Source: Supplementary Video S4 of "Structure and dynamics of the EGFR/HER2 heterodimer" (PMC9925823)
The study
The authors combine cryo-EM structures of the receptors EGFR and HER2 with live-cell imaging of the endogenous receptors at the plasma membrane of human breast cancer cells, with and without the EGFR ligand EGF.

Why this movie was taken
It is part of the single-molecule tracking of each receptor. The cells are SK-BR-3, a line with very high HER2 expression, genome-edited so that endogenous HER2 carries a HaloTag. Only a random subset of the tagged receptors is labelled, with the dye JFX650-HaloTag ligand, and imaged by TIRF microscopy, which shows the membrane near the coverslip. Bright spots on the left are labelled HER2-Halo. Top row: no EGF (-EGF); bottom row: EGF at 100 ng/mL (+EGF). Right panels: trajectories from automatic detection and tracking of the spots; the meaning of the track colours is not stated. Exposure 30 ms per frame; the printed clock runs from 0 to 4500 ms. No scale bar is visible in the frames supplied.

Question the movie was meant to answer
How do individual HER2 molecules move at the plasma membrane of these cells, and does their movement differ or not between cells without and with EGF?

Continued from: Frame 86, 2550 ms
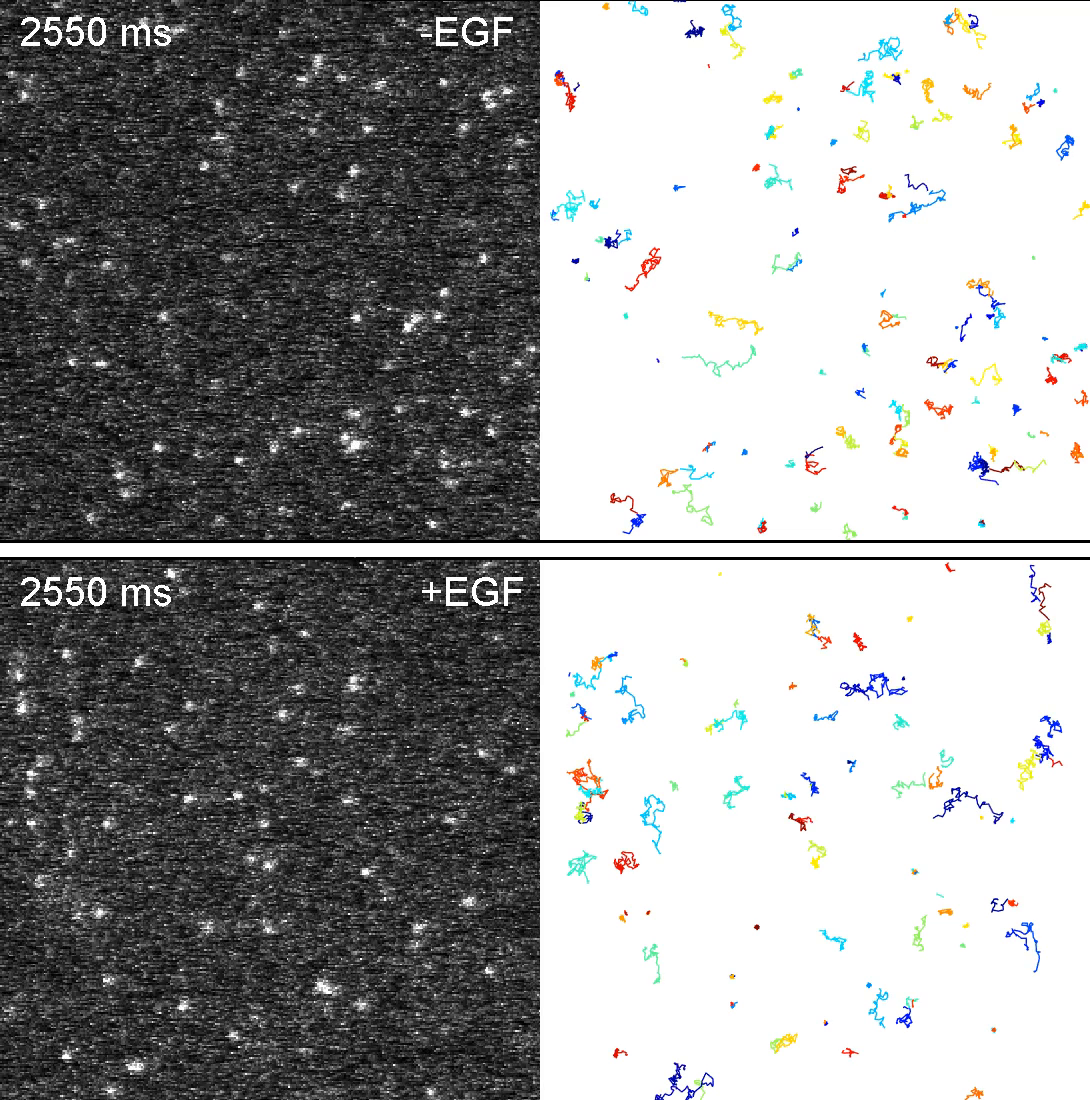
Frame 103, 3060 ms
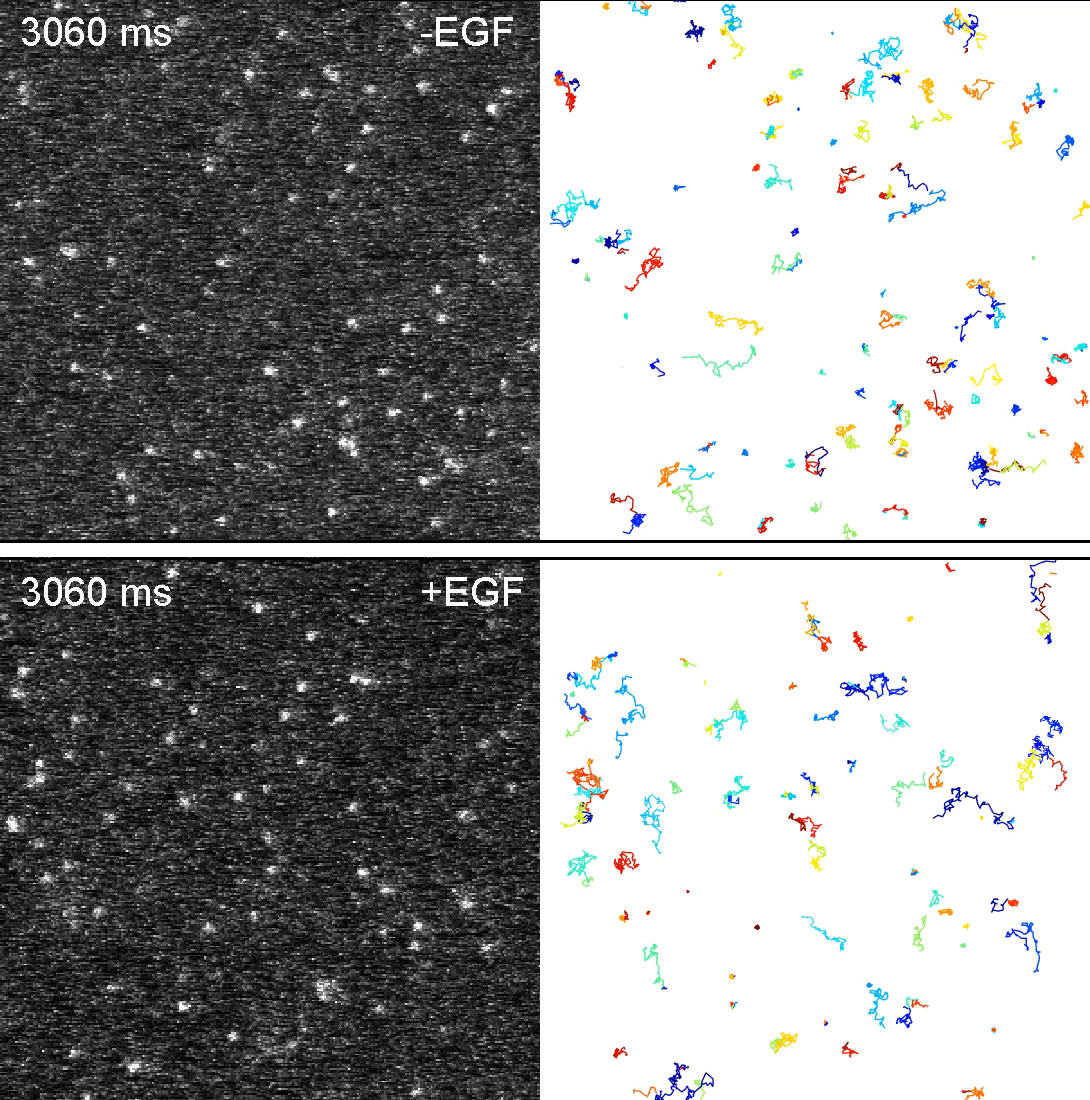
HER2 keeps diffusing in both cells, while one bright group in the EGF-treated cell shows receptors staying together without being rigidly fixed. Low in that cell, the mobile receptor that reached a stationary one remains beside it for about half a second. Their joint signal, at least twice that of the stationary receptor before the meeting, stretches, partly resolves into two spots, then spreads into a broader, dimmer patch. At least two labelled receptors are probably shuffling within a shared compartment or loose assembly. An endocytic structure is possible but not shown, and the untreated cell also keeps a bright group, so EGF need not be the cause.

Higher in the EGF-treated cell, the close pair that first split at 1830 ms opens: one receptor holds its position while its partner moves out to about twice the earlier gap by 3 s. A second pair, nearer the middle, does the reverse. Its receptors overlap as one bright spot, then lengthen into two barely resolved neighbours, again with one fixed. A held receptor with a mobile neighbour is thus a recurring arrangement, though not proof of dimerization.

Elsewhere with EGF, a central receptor makes a fairly straight run and another on the right curves into new membrane. Without EGF, several paths lengthen too, while compact tracks persist in both. Some HER2 therefore remains freely mobile in EGF, with no evident general slowing.

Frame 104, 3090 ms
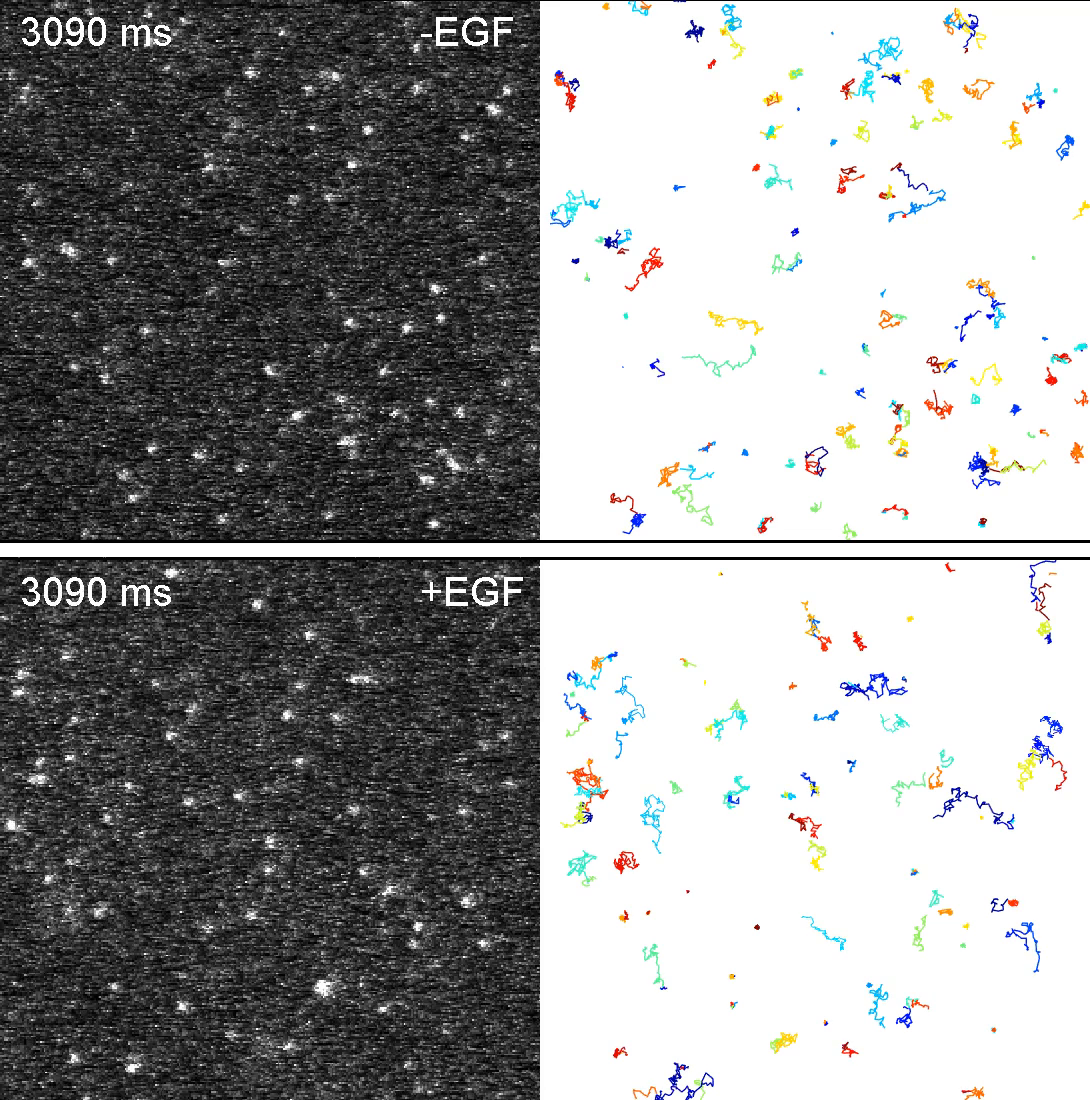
HER2 barely changes position over this single 30 ms exposure, and the tracks are almost unchanged in both cells. That is expected: with the diffusion coefficient of about 0.1 µm²/s measured for HER2 in HeLa cells (PMC10198881), a receptor moves only about a tenth of a micrometre in this time, less than the optical limit. So this step says nothing about confinement or about EGF.

The one informative change is in the bright group low in the EGF-treated cell, which goes from a broad, dim patch back to a compact, bright spot. The spread I described at 3060 ms was therefore not the group dispersing. Its labelled receptors probably stay close together and shift within a small compartment or loose assembly, although motion during the exposure and photon noise could also alter a single image. The pair nearer the middle of that cell is still one elongated signal, without dispersing.

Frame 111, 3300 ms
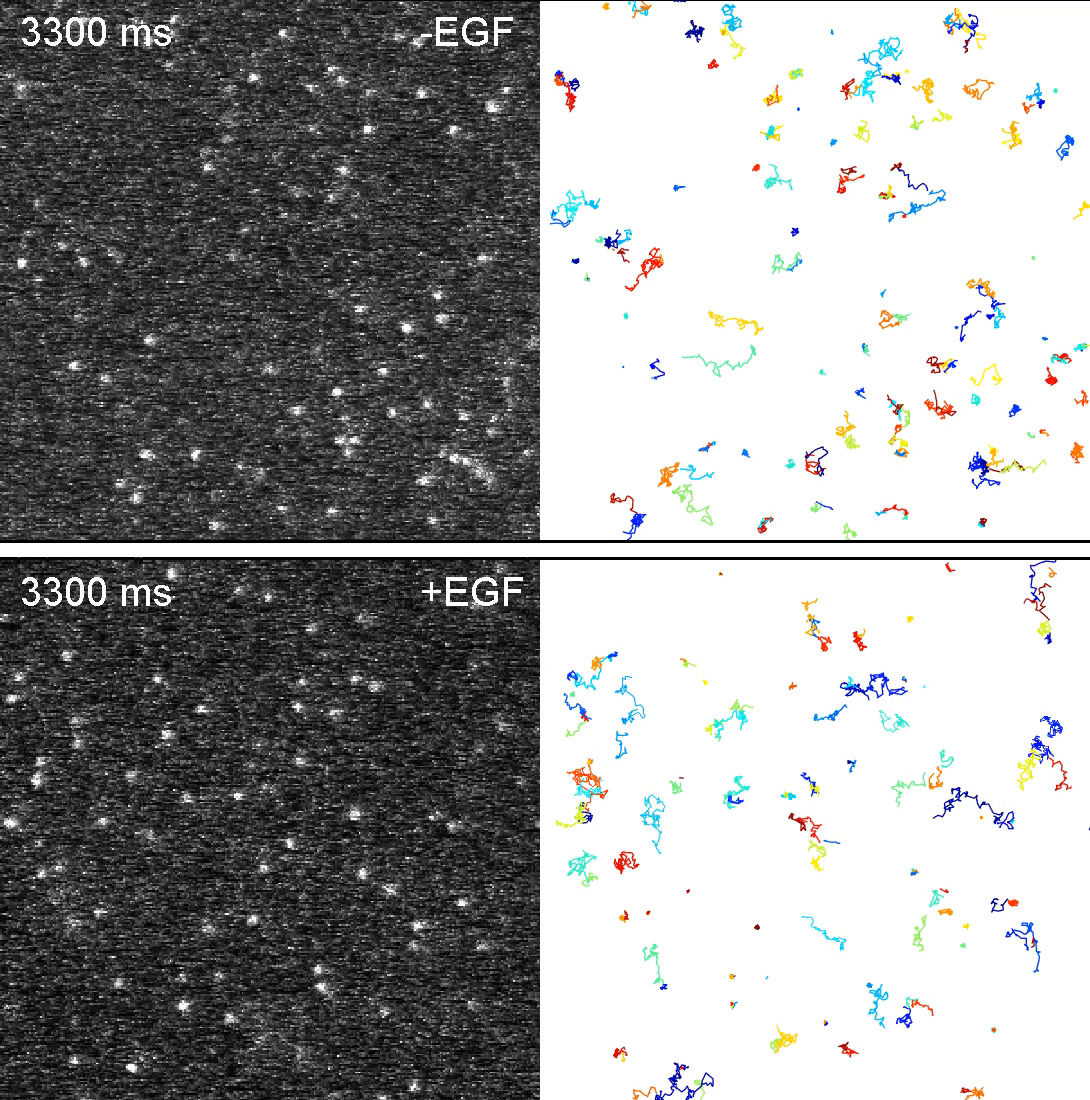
HER2 receptors that looked gathered are rearranging in both cells, again with or without EGF. In the untreated cell, the loose group near the lower edge spreads over about 100 ms into a short, uneven line. The line lasts across several exposures, so blur from one fast receptor is unlikely. Several labelled receptors are probably moving apart, perhaps along a membrane fold or between actin barriers, though neither is visible.

With EGF, the compact low group stays bright at first, then ends as two dimmer, separate spots. Its receptors were therefore near one another rather than fixed together, and they may still share a compartment. Both pairs higher in that cell are still present. In the one nearer the middle, the elongated signal resolves cleanly as the mobile receptor steps out to about twice its earlier gap, while its partner has not moved. In the other, the partner that had moved out has come back part of the way to its stationary neighbour. Return after moving off suggests a locally restricted area more than a chance crossing, though neither case shows binding.

Nearby, a receptor extends its path in EGF, while a new path lengthens near the lower edge without it. EGF still produces no evident general slowing.

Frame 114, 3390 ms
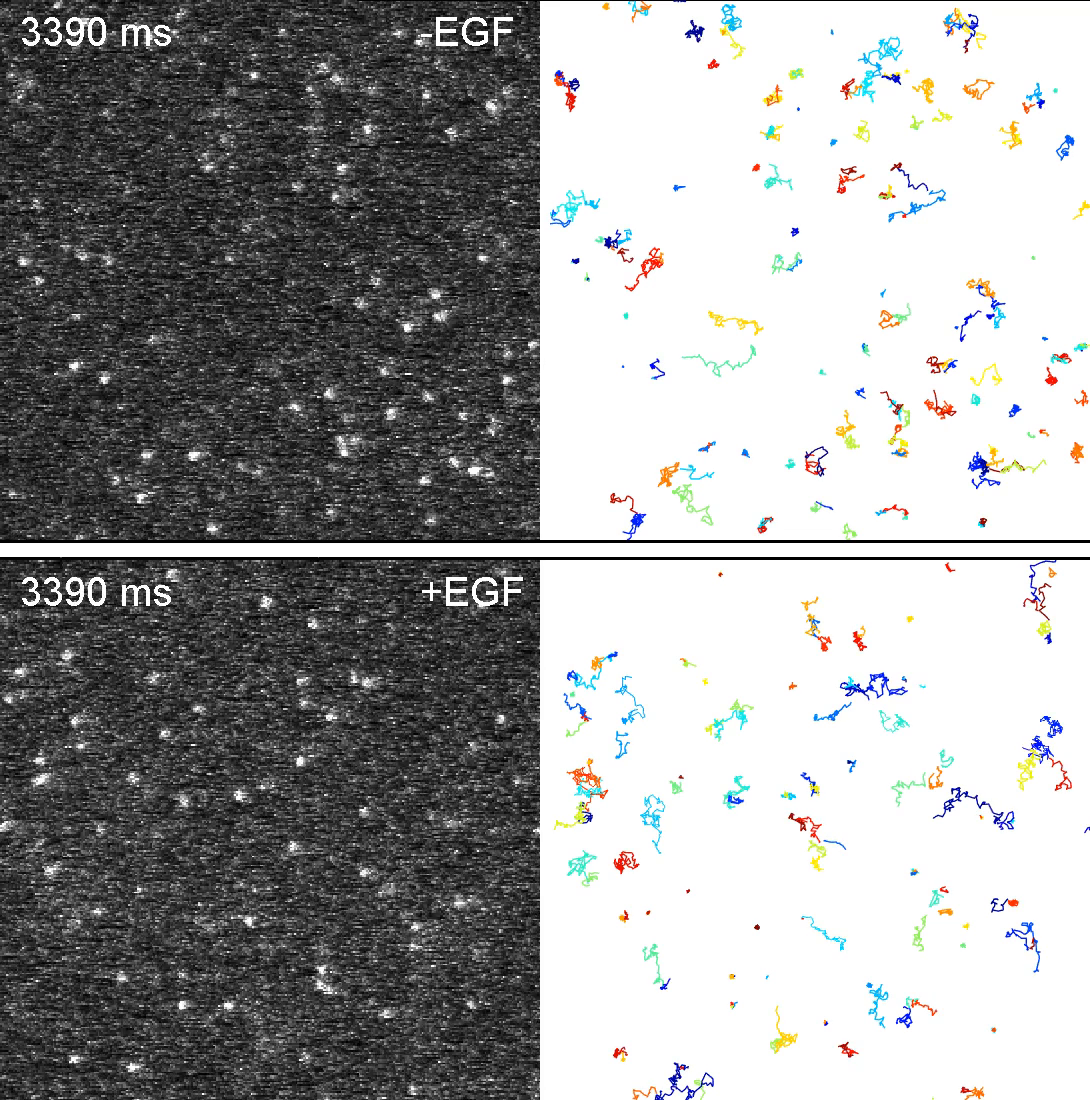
HER2 leaves one of its compact territories in the EGF-treated cell. Low in that cell, a receptor that had filled a small knot makes a short, nearly straight run towards the middle of the cell, covering about the knot's own width within 90 ms. The hold there was therefore probably temporary, as when a receptor slips past an actin barrier or leaves a loose assembly. One quick run also fits chance in a random walk, or the tracker linking two neighbouring molecules. It does show that tight tracks with EGF need not mark permanently trapped HER2.

In the untreated cell, the uneven line near the lower edge resolves into a few separate spots, supporting several receptors moving apart over one fast molecule. Not far away, a small cluster draws into one brighter patch. With EGF, two close pairs, one low in the cell and one near its side, stay paired. Crowding and release occur in both cells, with no evident general slowing by EGF.

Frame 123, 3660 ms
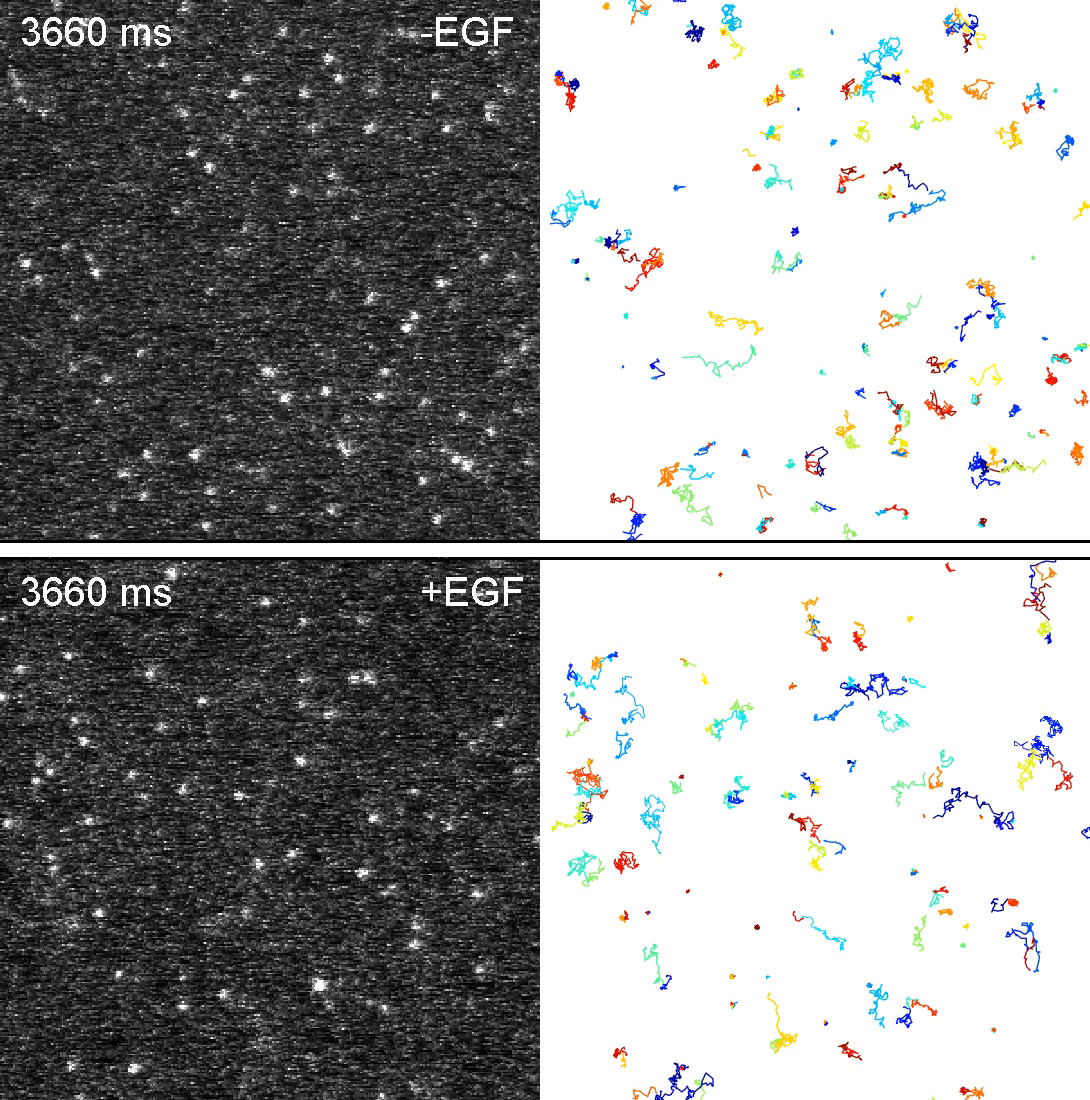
HER2 receptors low in the EGF-treated cell draw together again. The close pair there is still elongated at first, then collapses into one compact, bright spot by about 3540 ms and stays so for at least 120 ms. With the earlier splits and rejoinings at this site, that fits a few labelled receptors sharing a small compartment or loose assembly, perhaps a pit, better than one chance meeting. Direct dimerization is still unproven.

The pair higher up does the reverse, passing from one bright spot through an elongated signal to two neighbours. Two other receptors toward the right side hold an almost constant separation, each leaving only a dot-like track, so they are probably held independently.

The receptor that left its knot has gone slightly farther without returning, which modestly favours release. Another path doubles back beside an earlier track with EGF, while a receptor right of centre extends into new membrane without it. Held and mobile HER2 still coexist in both cells, with no evident general slowing by EGF.

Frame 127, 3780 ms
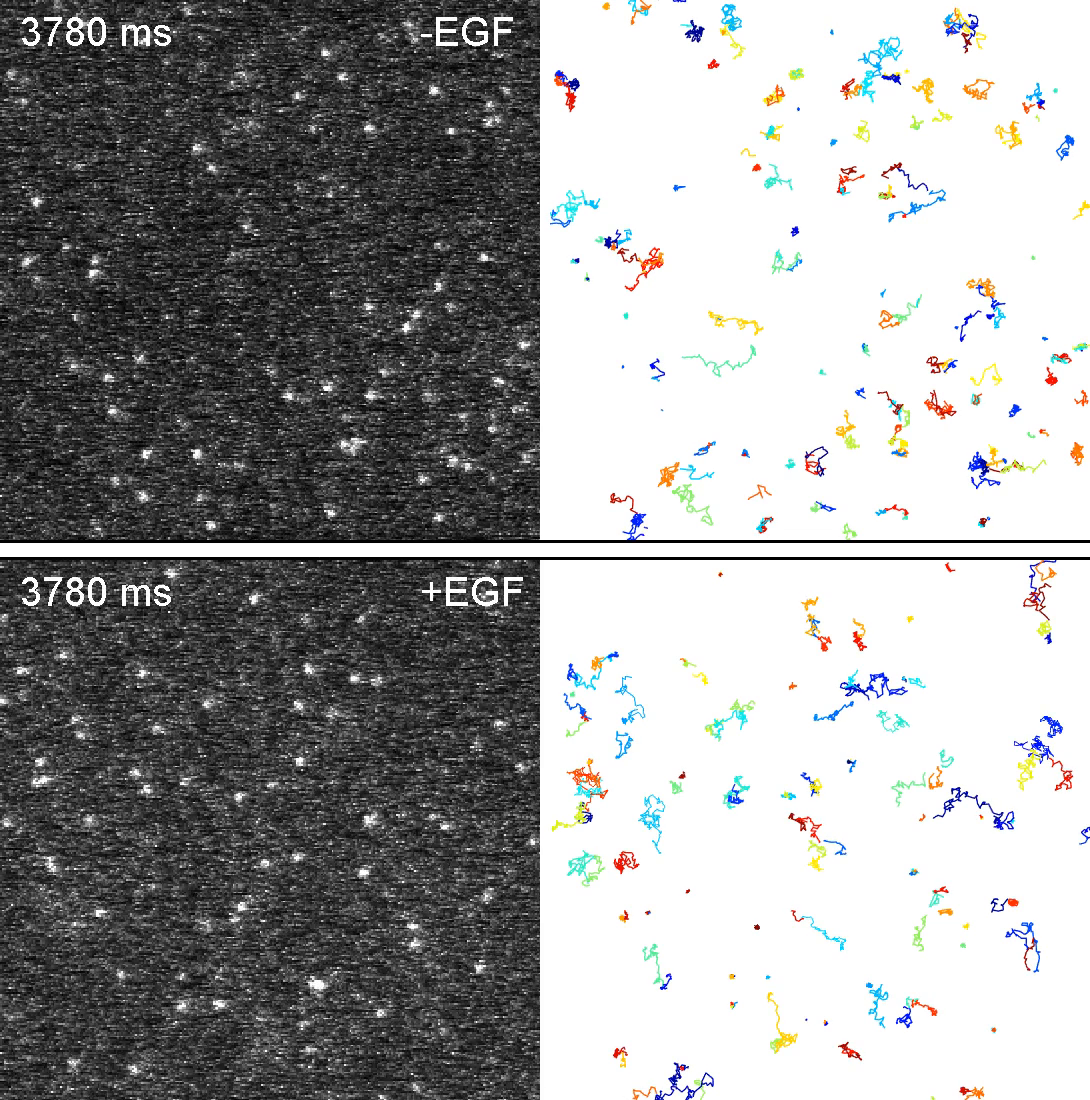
HER2 receptors make mostly small moves over these 120 ms, and nearness persists at several sites without clear dispersal. In the EGF-treated cell, the low group stays one bright, compact signal, only slightly lengthened at the end, extending its spell together to roughly a quarter of a second. That supports a shared small compartment or loose assembly. The pair higher up stays resolved and its gap widens modestly, but only one receptor moves; its partner keeps the position it has held since before the pair formed. So this is one held and one mobile receptor rather than two diffusing freely. The two dot-like neighbours near the side still keep their spacing, strengthening the case that each is held.

The untreated cell behaves alike: a vertical pair toward one side stays close together, while the low group gathers into a brighter spot, then spreads into dimmer ones. Sustained proximity therefore does not require EGF.

A spot also appears near the side of the untreated cell and lasts at least two exposures; dye recovery, delivery to the membrane or lateral entry could explain it. Tracks barely lengthen, so this interval adds no evidence of EGF slowing HER2.

